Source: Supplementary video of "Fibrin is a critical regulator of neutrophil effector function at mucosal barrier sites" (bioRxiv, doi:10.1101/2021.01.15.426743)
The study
The authors study how the clotting protein fibrin and neutrophils interact in the oral mucosa, using mutant mice, human tissue and genetics, and isolated neutrophils plated on purified fibrin.

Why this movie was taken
It belongs to the cell culture assay for neutrophil extracellular trap (NET) formation, the release of DNA by neutrophils. Human blood neutrophils were plated on mouse fibrin. Left panel (WT): wild-type fibrin. Right panel (KI): presumably fibrin from Fgg 390-396A knock-in mice, which lacks the binding motif for the neutrophil integrin αMβ2. Blue should be Hoechst (DNA of all cells) and green Sytox Green (DNA of cells whose membrane is no longer intact, or DNA outside cells). Any red signal is not explained. Widefield, 20x objective, one frame every 5 min for 5 h; the printed clock (h:min) runs from 00:00 to 05:00. In this assay medium with or without the stimulant PMA (15 nM) was added after the first 10 min of imaging; which applies here, and whether the clock starts before or after that addition, is not stated. No scale bar is visible.

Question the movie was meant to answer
How do the neutrophils and their DNA change over 5 h on each type of fibrin, and do the two panels differ?

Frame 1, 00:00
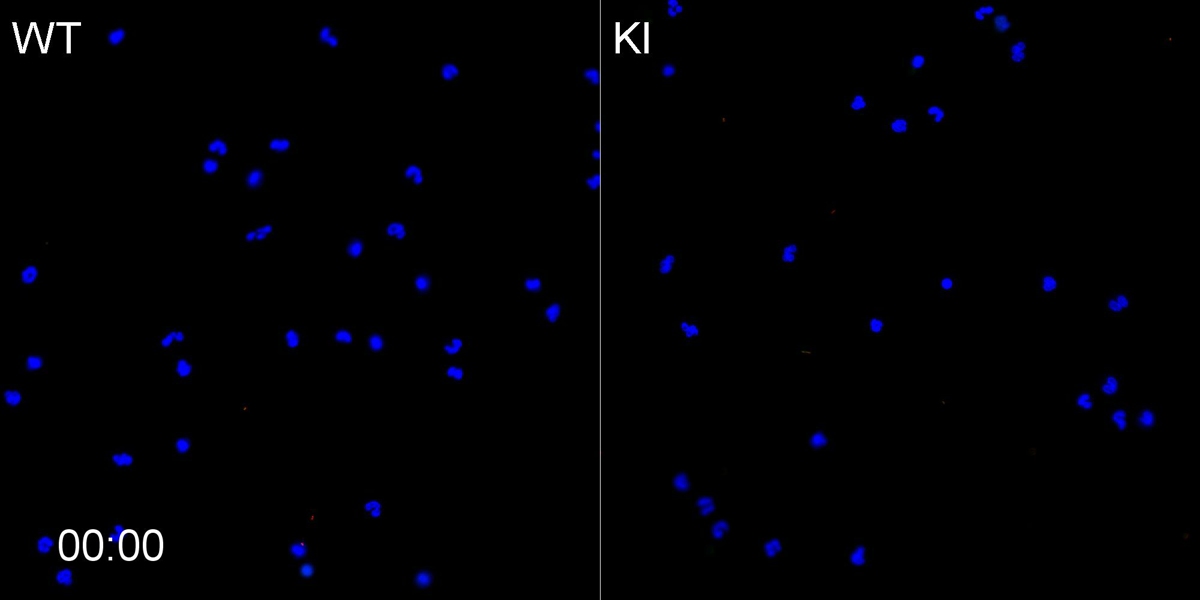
These are human blood neutrophils, short-lived killers that crawl into tissue and recognise fibrin through the integrin αMβ2 (Mac-1). In other work, fibrin binding through this receptor primes adhesion, the oxidative burst and degranulation. Strong activation can also drive NET release: oxidants and granule proteases such as elastase, or histone citrullination by PAD4, loosen the chromatin, the lobes merge, the nuclear envelope breaks, and DNA spills out once the plasma membrane ruptures. The knock-in fibrin presumably still polymerises but lacks the αMβ2 motif, so the comparison asks whether that contact alone changes the neutrophils' fate. If PMA is present, it would activate protein kinase C directly and could bypass part of the need for the receptor.

At the start the cells on both fibrins are resting or only just settled, with intact membranes. Hoechst shows compact nuclei, many bent or split into the lobes typical of mature neutrophils; the rounder ones are probably lobes seen end-on or out of focus. Almost no nucleus takes up Sytox, apart from a faint hint in one or two cells per panel, probably damaged in handling, and no DNA lies outside cells. The WT field holds somewhat more cells, so later differences should be judged as fractions.

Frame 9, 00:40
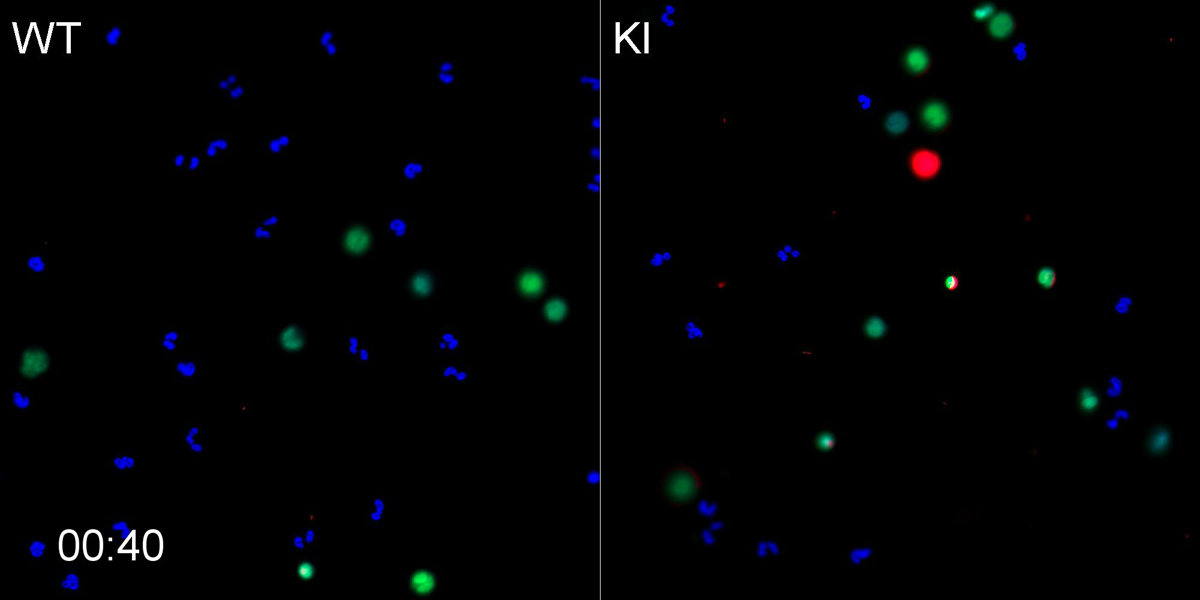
A minority of neutrophils on both fibrins are losing membrane integrity. About 8 of 37 nuclei on WT and 12 of 25 on KI now take up Sytox, so this early loss is proportionally greater on KI, though the fields are small. Many of these nuclei change from compact or lobed to larger, rounder and more diffuse, so their chromatin is probably decondensing. In several this is already visible by 00:15, and Sytox then climbs over 10 to 25 minutes as Hoechst weakens, perhaps because Sytox displaces or quenches it. The DNA stays in discs, with no spread threads. In other work PMA-driven NET release from human neutrophils came about two hours after stimulation (PMC6138659), so early lysis of handling-damaged cells is a serious alternative, especially for the small, bright nuclei.

The other cells keep Sytox out; their lobes look more separated and several have moved, consistent with flattening and crawling. Some rounder nuclei at the start were therefore probably already failing, not just lobes seen end-on. A large, bright body on KI at 00:40 lies where no cell sat five minutes earlier, so it is probably dead material floating past. The unexplained extra signal in it appears to be Sytox, displayed separately where it does not persist, and not another probe.

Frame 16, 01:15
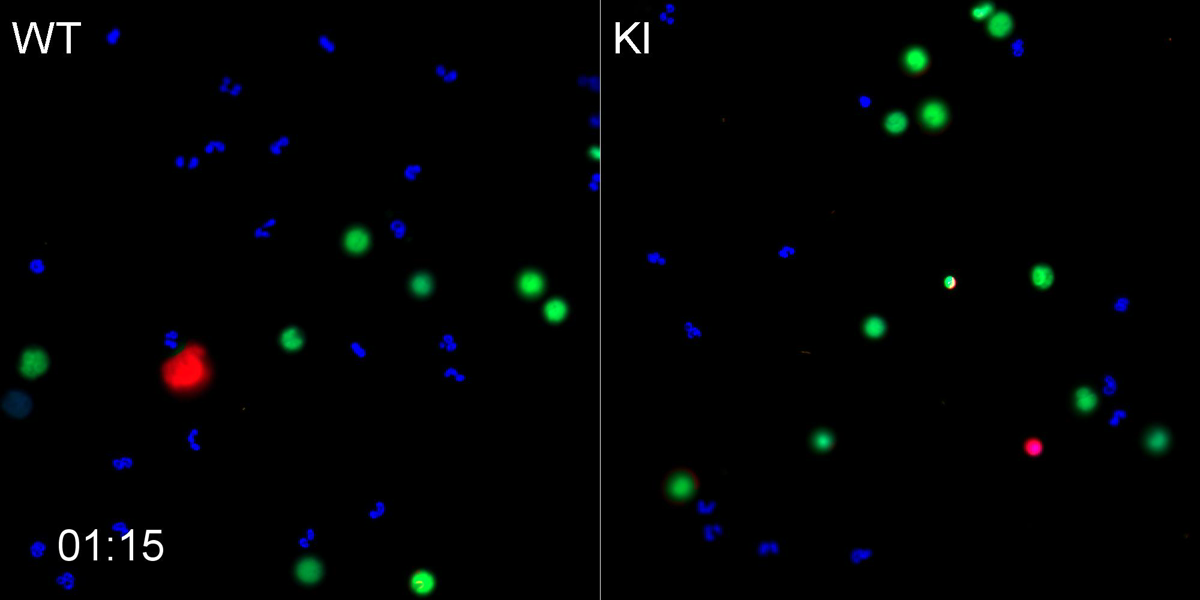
On WT fibrin, the first neutrophil bursts, in an order that fits NET formation better than simple lysis: chromatin loosens first, then the membrane fails. A lobed nucleus left of centre blurs from 00:55, is swollen and Sytox-free at 01:00, and by 01:05 is a ragged, intensely Sytox-bright mass several times its resting area that keeps widening to 01:15. Chromatin swelling is known to tear the plasma membrane in NET release (PMC6138659), which would explain so abrupt a change. A second cell, at the far left edge, stays compact until 01:05, swells and dims by 01:10 and shows faint Sytox at 01:15, so its membrane is leaking without a burst. Elastase or PAD4 acting on histones could loosen both nuclei. The small, bright Sytox-positive WT nucleus expands over about 10 to 15 minutes around 00:45, so a compact look did not mark a finished, separate fate.

On KI, the same 12 of 25 nuclei are Sytox-positive; they brighten, but no other resident cell joins them. WT rises to about 11 of 37, counting the burst one, so the early KI excess has paused. Apart from that mass, released DNA still holds together in discs. A compact nucleus with strong Sytox appears on KI at 01:15 where no cell lay, so it is probably a dead cell drifting in.

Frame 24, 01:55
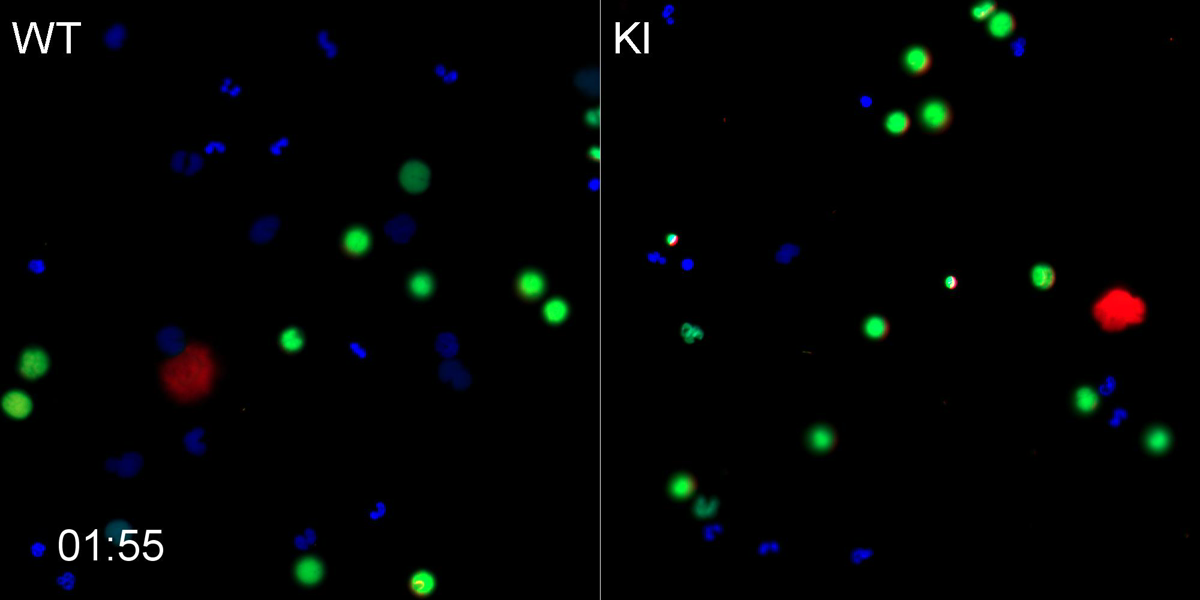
A wave of chromatin loosening is now passing through the neutrophils on WT fibrin, ahead of membrane failure. Roughly ten nuclei there have swollen and dimmed, their lobes merging or blurring, while still excluding Sytox. Sharp neighbours argue against focus loss. One nucleus loosens between 01:20 and 01:30, shows faint Sytox by 01:35 and clearly fills by 01:50, supporting the NET-like order. Decondensation therefore takes minutes once triggered, but its onset varies between cells.

KI produces its first burst: a lobed nucleus near the right swells by 01:25, hints at Sytox by 01:30 and at 01:35 is a ragged, Sytox-bright mass more than twice its swollen size. Losing the αMβ2 motif therefore does not block abrupt release. The earlier WT mass has spread and is thinning, while the Sytox discs around it keep brightening, so its DNA is probably dispersing.

Sytox-positive cells rise to about 15 of 37 on WT and 15 of 25 on KI, each including one burst. KI has few loosening nuclei in reserve. One of its new cells admits Sytox with its lobes still distinct, so its membrane failed before full decondensation. Integrin contact could be promoting the WT wave, but the KI sample is small. The dead, compact KI cell drifts across the field until 01:30; a tiny condensed nucleus that appears at 01:35 is probably the same cell, settled.

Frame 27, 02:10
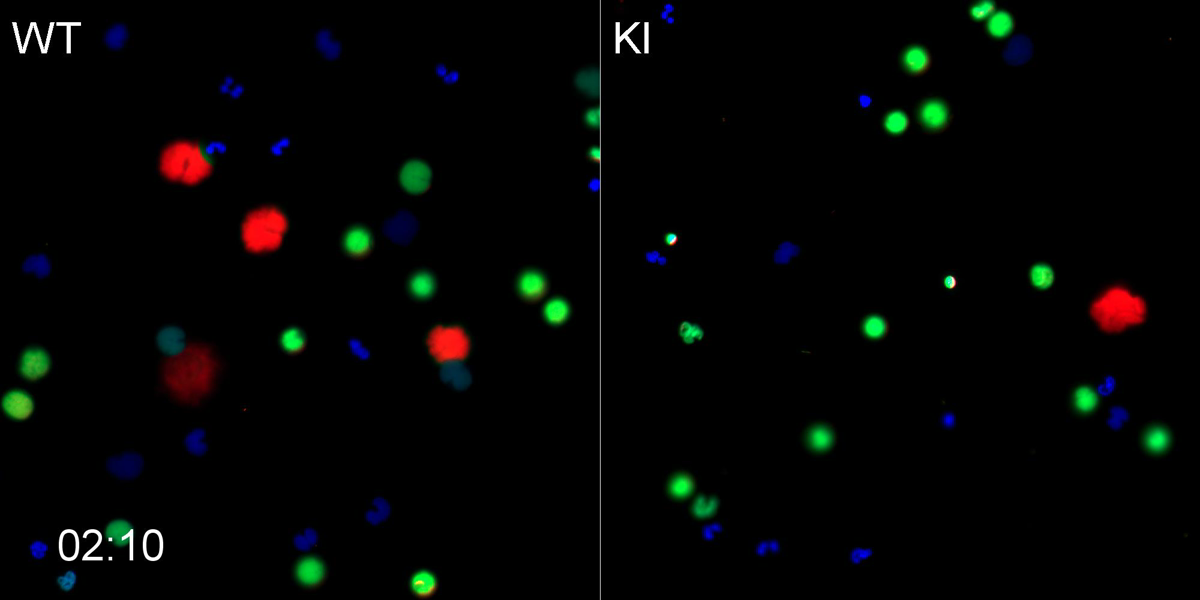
On WT fibrin, the wave of chromatin loosening is turning into membrane failure. Three swollen, Sytox-free neutrophils burst, two by 02:00 and one beginning at 02:05. Within 5 to 10 minutes each goes from excluding Sytox to a bright mass about three times its swollen area, still showing the cleft between lobes. Swollen chromatin pressing on the cell surface until the plasma membrane tears would explain this speed; in other work the nuclear lamina had already torn when swelling began (PMC6138659). Two swollen neighbours instead admit Sytox gradually over 10 to 15 minutes, suggesting a slower leak.

More WT nuclei are loosening, so recruitment continues. About 21 of 37 are Sytox-positive, four of them burst. KI adds no resident breach and stays at about 15 of 25, with one lobed nucleus swelling by 02:05: slower, but not blocked. Compact, Sytox-free cells also cross the KI field in straight steps, probably intact cells carried by the medium. They are loosely attached or unattached, so they should not be read as crawling.

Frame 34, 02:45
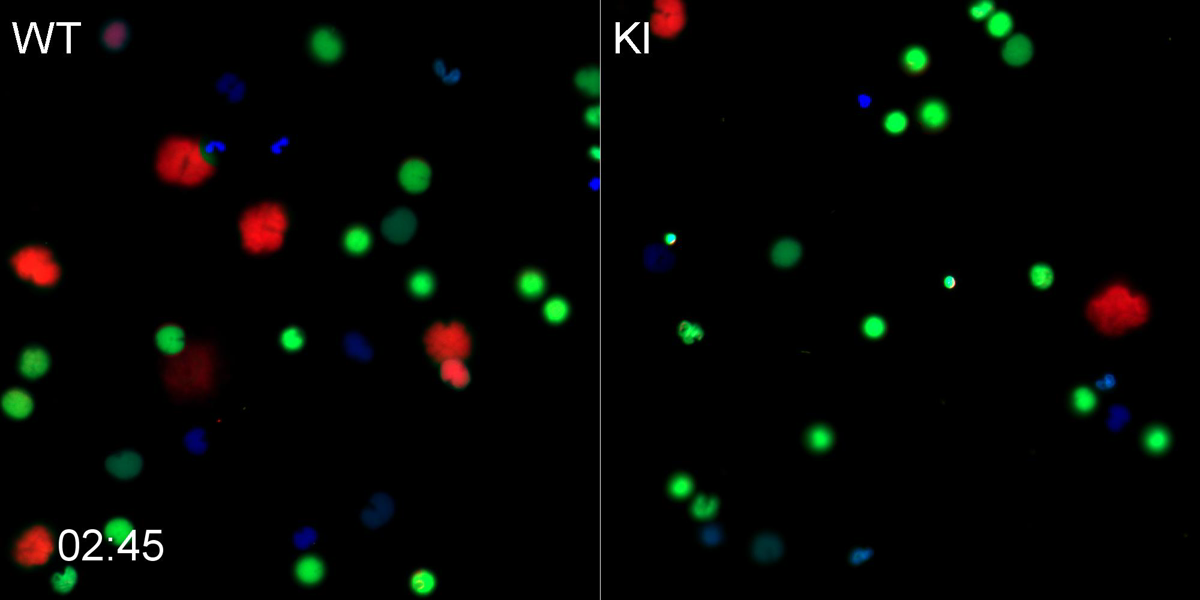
Neutrophils on both fibrins are now breaching in quick succession, and KI has caught up. It loosened four or so lobed nuclei, and about 23 of 26 nuclei there now contain Sytox, four only faintly and two of them burst. WT has about 29 of 36, six burst. KI was therefore delayed: missing integrin contact does not prevent death here. PMA, if present, could explain this, since PMA-driven NET release did not need adhesion in other work (PMC6781793).

The routes differ. One WT nucleus near the lower left is only slightly loosened at 02:10, swollen by 02:20 and burst by 02:25; another, at the left edge, swollen since 02:10, bursts by 02:30, both with almost no Sytox beforehand. KI repeats this at its upper left edge, where a nucleus swells from 02:20 and bursts by 02:45. Most other nuclei fill gradually, and faint uptake into still-lobed nuclei suggests membranes leaking before decondensation finishes.

Two WT nuclei leak in an intermediate way. One has filled steadily since 02:00 and another starts at 02:25; both become intensely Sytox-bright but remain compact, so an open membrane does not by itself make the chromatin spread. The oldest WT mass keeps fading while neighbouring discs hold or gain Sytox, which points to DNA leaving or breaking down and not to bleaching.

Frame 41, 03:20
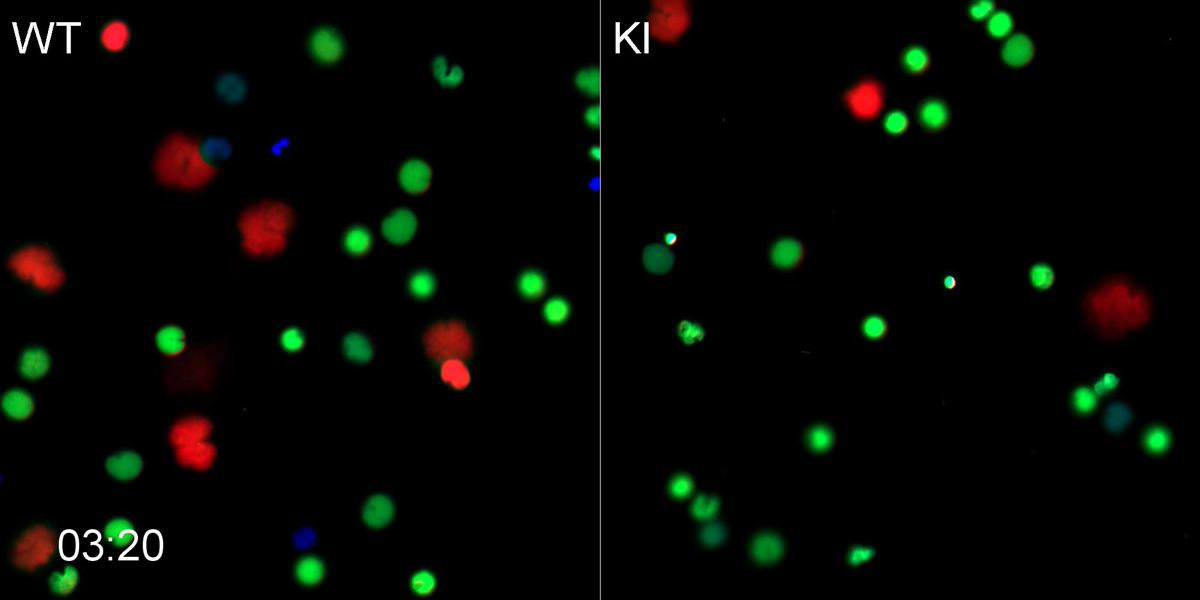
The last resisting neutrophils are now dying: on KI all 26 nuclei contain Sytox, three of them burst, while on WT about 33 of 36 do, seven burst, and three stay intact, two of them compact. Missing integrin contact therefore spares none of the settled KI cells in view.

KI shows leak and burst as separate steps in one cell. Its nucleus stays compact until 02:55, swells to a smooth disc by 03:00 and fills with Sytox from 03:05 to 03:15 while keeping that round outline; by 03:20 it spreads with blurred edges. The membrane was thus permeable about 10 to 15 minutes before the chromatin escaped, perhaps held meanwhile by the cell remnant or lamina. On WT, a nucleus swollen but Sytox-free for at least half an hour admits the dye at 03:15 in one lobe before the other, then fills and expands by 03:20. A local membrane tear is a likely cause.

Most other cells leak gradually, some with their lobes still distinct. Bursts are somewhat commoner on WT (about a fifth versus an eighth), so αMβ2 contact may influence how chromatin is released more than whether cells die, though numbers are small. Older burst masses dim as their edges soften while the discs hold steady, suggesting dispersal or digestion of DNA.

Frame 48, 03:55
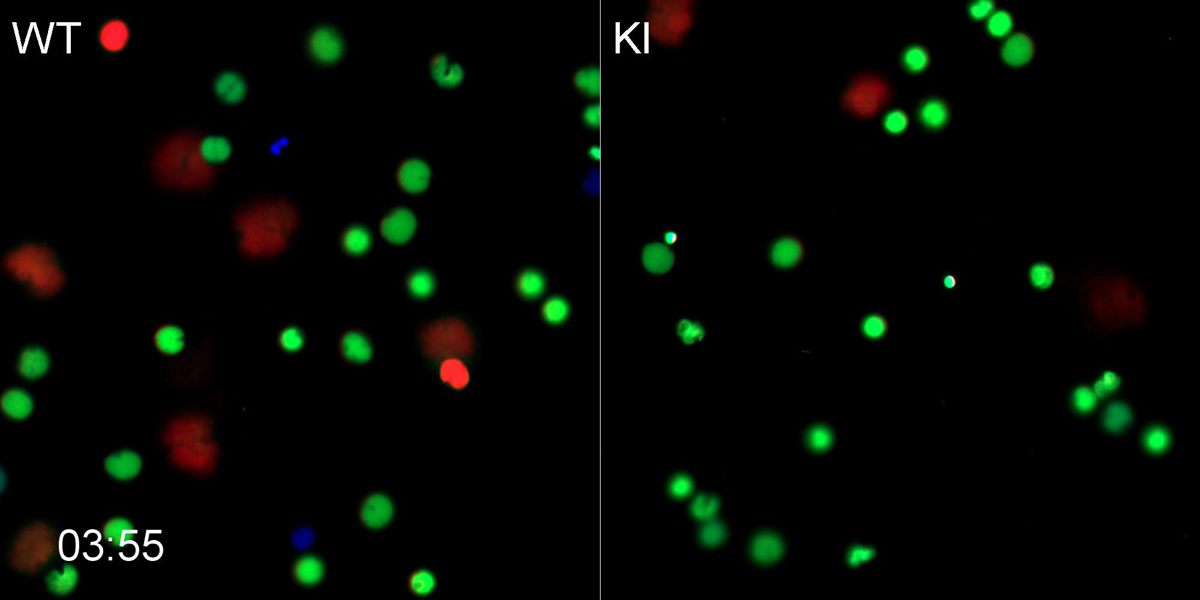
The neutrophils have almost run out of intact cells, and the remaining breaches are slow leaks: no nucleus on either fibrin newly bursts. On WT, two already swollen nuclei fill with Sytox over about half an hour while keeping their clefts, as does a third more weakly at the left edge. Their membranes are probably becoming permeable without the chromatin bursting outward. KI's palest nuclei brighten similarly.

One late WT cell at the right edge repeats the early step: its compact nucleus swells and dims between about 03:25 and 03:55, still without Sytox of its own. Only one compact lobed WT nucleus now holds out, plus a swollen one, so sensitivity to the trigger varies between cells.

The burst masses keep thinning. One WT mass loses about a quarter of its Sytox in this interval while its outline widens slightly, and another loses its lobe cleft as it spreads. Intact Sytox discs stay level, and two WT nuclei filled with Sytox but still compact stay bright, so bleaching is an unlikely cause. Loss of DNA into the medium or out of focus, perhaps helped by nucleases, fits better.

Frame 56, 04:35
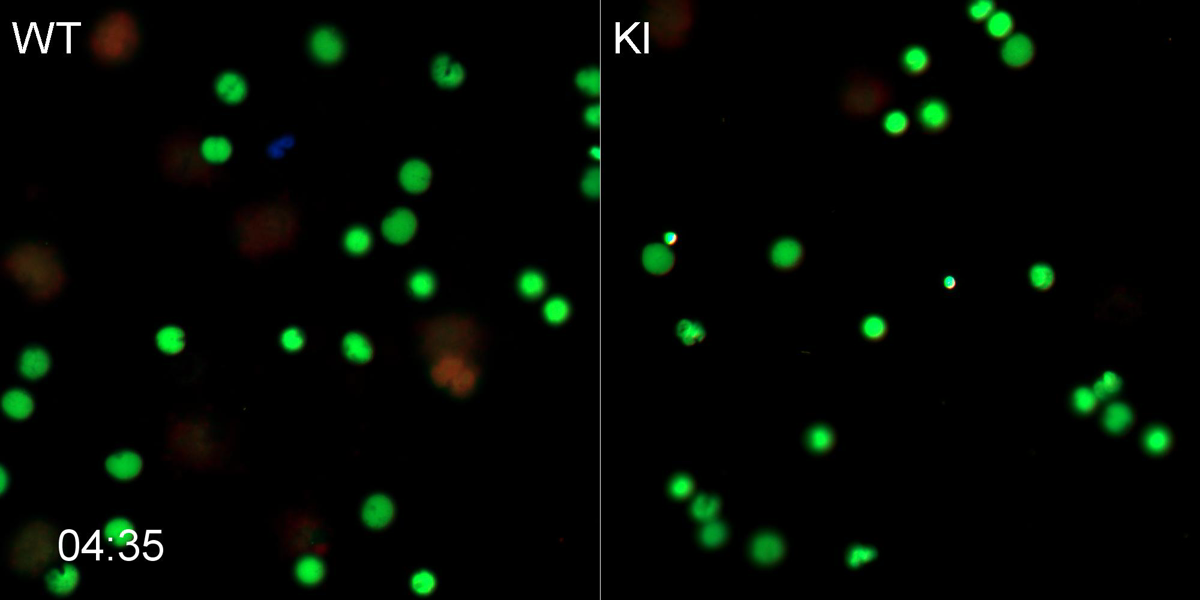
On WT fibrin, the last resisting neutrophils are giving way, one by a burst that begins on one side. The swollen, Sytox-free nucleus near the bottom is unchanged to 04:05, half Sytox-filled and spreading at 04:10 and wholly ragged by 04:15, then thins to fragments by 04:35. This supports a local tear, with chromatin then escaping quickly. The late right-edge cell instead fills with Sytox over about half an hour. The last compact lobed nucleus swells and dims from 04:20 and admits a trace of Sytox by 04:30, so its chromatin loosens shortly before its membrane leaks and no WT cell remains in the resting state.

The two WT nuclei that had been filled with Sytox yet compact finally burst, one by 04:25 and the other by 04:30. Both had been leaking for two hours or more, so a permeable membrane and chromatin release are separate steps, and something, probably lamina or another part of the cell remnant, had been holding the DNA in.

KI cells add no events. Its burst masses fade, one nearly vanishing, while the discs on both fibrins keep their Sytox, so the thinning belongs to the released DNA.

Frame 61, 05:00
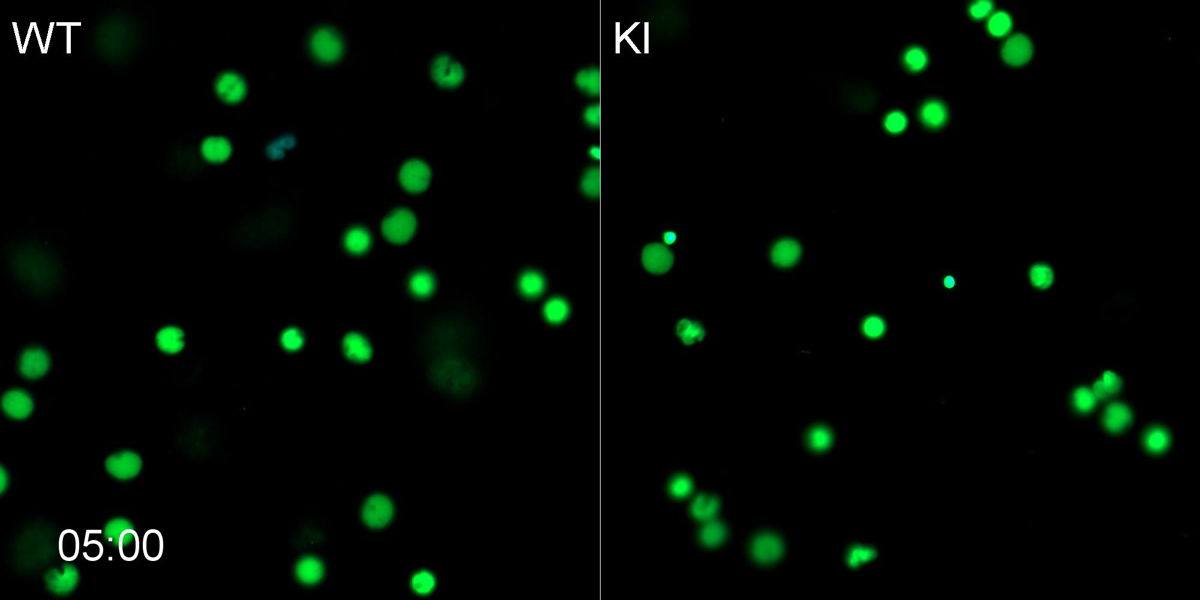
The last WT neutrophil is now filling with Sytox, which has risen steadily from a trace at 04:35. Its nucleus has enlarged further and its Hoechst has dimmed, yet the lobes stay distinct, so its membrane leaks while decondensation is only partial. No intact cell is left in view on either fibrin, and no KI cell changes state.

The end state is mostly dead cells whose DNA still sits in discs or lobes, probably held by a partly intact nuclear scaffold. The nuclei that burst are now only faint, soft-edged Sytox clouds, as expected for spread, diluted DNA: ten burst on WT and three on KI, and the earliest mass on each fibrin has almost disappeared. A burst mass on WT that first appeared at 02:00 has lost over nine tenths of its Sytox, whereas intact discs have lost almost none. Released DNA is therefore leaving or being broken down, and bleaching cannot account for the difference. Missing αMβ2 contact may reduce bursting release but does not prevent death, with small numbers and one field each.

